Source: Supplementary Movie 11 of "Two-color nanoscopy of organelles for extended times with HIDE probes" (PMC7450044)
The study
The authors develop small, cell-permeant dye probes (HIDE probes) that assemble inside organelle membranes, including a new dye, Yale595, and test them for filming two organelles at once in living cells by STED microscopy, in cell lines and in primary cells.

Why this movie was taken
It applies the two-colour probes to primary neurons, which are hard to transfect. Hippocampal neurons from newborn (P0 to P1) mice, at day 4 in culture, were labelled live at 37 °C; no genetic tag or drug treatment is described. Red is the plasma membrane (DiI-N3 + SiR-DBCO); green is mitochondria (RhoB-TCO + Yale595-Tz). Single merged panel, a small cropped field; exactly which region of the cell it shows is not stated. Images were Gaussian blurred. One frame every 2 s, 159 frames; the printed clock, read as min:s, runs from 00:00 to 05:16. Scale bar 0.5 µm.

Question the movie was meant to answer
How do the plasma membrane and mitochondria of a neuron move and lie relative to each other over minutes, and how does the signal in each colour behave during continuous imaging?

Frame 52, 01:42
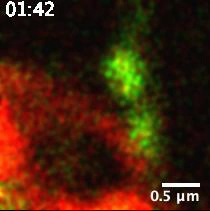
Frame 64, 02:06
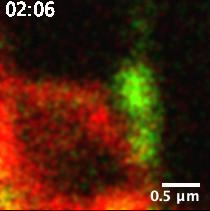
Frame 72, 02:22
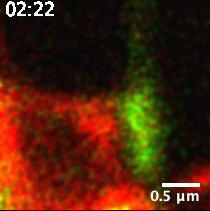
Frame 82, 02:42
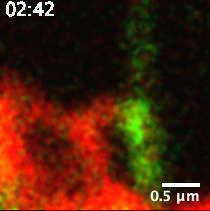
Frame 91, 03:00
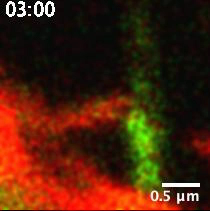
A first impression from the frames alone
The mitochondrion-bearing process shows almost no plasma membrane signal. Seen: beyond the rod a straight track about 0.3 µm wide keeps faint mitochondrial-channel signal for minutes but has barely any membrane signal, and no membrane outline flanks the rod, while the adjoining cell surface is strongly labelled. A membrane strip was visible along this process earlier (about 00:36 to 01:12). Established: an intracellular mitochondrion must be enclosed by plasma membrane. Inference: the process may lie out of the focal plane, belong to another cell that took up less membrane probe, have lost its probe locally, or have a surface too thin to register beside the bright sheet. The faint track may instead be mitochondrial probe in other internal membranes such as axonal ER. Each changes how the membrane-to-mitochondrion relation should be read.

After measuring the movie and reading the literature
Neuronal process whose membrane dye barely shows
In one film of one nerve-cell process, the stretch beyond its mitochondrion shows little surface-membrane dye beside a bright neighbour, probably because the stain is uneven, and the weak red there rises and falls with the mitochondrial colour.

The limits come first: this is one process in one movie, with no single-colour neuron control, no z-stack and no proof of which cell owns the process. Causes below are inferred.

A mitochondrion in a neurite must be wrapped by plasma membrane. The first reader saw a green rod and a faint line beyond it without a red coat. For the line this holds. Its red peaks at 12-35 units, against 117-139 in the red strand of similar width that touches the rod. After subtracting half the green, the line stays below a tenth of the strand in 95 of 96 frames, averaging 2.5-4.6 units, and a noise-corrected fit allows zero. For the rod the claim is only partly right: no pair of edges is seen, but about 90 units of red lie over it, and a faint rim of 8-13 units remains on its free side.

The line's red rises and falls with the green, slope 0.48, near the rod's ratio of about 0.5. The neuron Methods omit the spectral unmixing listed for the HeLa and HUVEC two-organelle recordings. Spill of the mitochondrial dye fits this. Two results count against it: the paper measured only 4.1% spill before unmixing in HeLa, so the red display gain would have to be about 12-fold higher, and inside the rod the covariation was weaker, slope 0.20-0.43. I hold it at about 55%.

The earlier red strip is real but sweeps sideways across the process and back while the green line stays nearly still. It looks like the neighbour's moving edge, not a coat later lost, and it shows that membrane over these pixels is visible.

Fig. 4f shows the line running beyond the crop, still without visible red, beside bright filopodia and neurites of varying redness. Low labelling of this neurite is the best single explanation (about 55%). Thinness remains possible: one HeLa protrusion shows only about 20% of its sheet's signal. Focus is untestable here. Bleaching fits poorly because the gap is already in the overview.

The paper shows the appearance without discussing it and calls the contact an interaction between dendritic filopodia and mitochondria. The closest other paper I opened reports inconsistent DiI labelling in fixed hippocampal neurons. What remains is a caution: the contacting process's own membrane is nearly unseen here, so red-green distances in this movie should not be read as a mitochondrion's distance to its own membrane. The movie's scale bar also differs from Methods and Fig. 4g by about 1.4-fold. This is a labelling and imaging limit, not new biology.

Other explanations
1. Thin or small membrane area (about 15%). For: a HeLa thin protrusion is only about 20% of its sheet, and unsubtracted track red is roughly 8% of a bright sheet (about 15 against 175-244). Against: the strand of similar width is far brighter.
2. Focus (about 15%). For: process and sheet may lie at different heights. Against: organelle and coat share nearly one plane (inference); widths of rod, track and strand are similar, 22-32 px. Not testable without a z-stack.
3. The red on rod and track is the process's own membrane, so the process is dim rather than bare (about 10%). For: 4.1% crosstalk and the rod regression. Against: red is centred on green and rises with a passing punctum.
4. Loss or bleaching during filming (about 3%). Against: Fig. 4f already lacks red; residual has no steady fall.
5. Display scaling hides normal edges (about 2%). Against: stretched and subtracted images show no pair of edges.
Separate and undecided: the faint green track may be RhoB-Yale595 in other membranes or cytosol, or out-of-focus mitochondria; one punctum appears on it at frames 99-102.

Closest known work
Nearest is the source, PMC7450044 (passages opened): same data, visible in Fig. 4f,g, not discussed; its Supplementary Fig. 14 already reports the spill (4.1%) that unmixing removes. PMC4023042 (passages opened): DiI in cultured hippocampal neurons with inconsistent labelling depending on fixation; same dye family, but fixed cells, crystals and no mitochondria. PMC4785223 (passages opened): SiR/ATTO590 live STED, 594/650 nm, negligible crosstalk in fixed cells; different orange dye, no neuron gap. PMC8651516 and PMC9907107: titles and abstract openings only. Left as new: only the measurement on this one movie, and the caution that the contacting process's own membrane is nearly unseen.

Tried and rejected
Repeated frames (none). Steady bleaching of the track (none). Normal edges hidden by scaling (none). Treating the 4-unit residual as proven membrane (dropped: gone at coefficient 0.7, noise-corrected intercept includes zero). Treating the rod's right rim as proven membrane (not accepted: nonlinear display or wider red blur possible). Treating bleed-through as near certain (dropped from about 80% to 55% after). Reading the early strip as the process's own coat later lost (disfavoured). Calling thinness excluded (dropped after the HeLa protrusion).

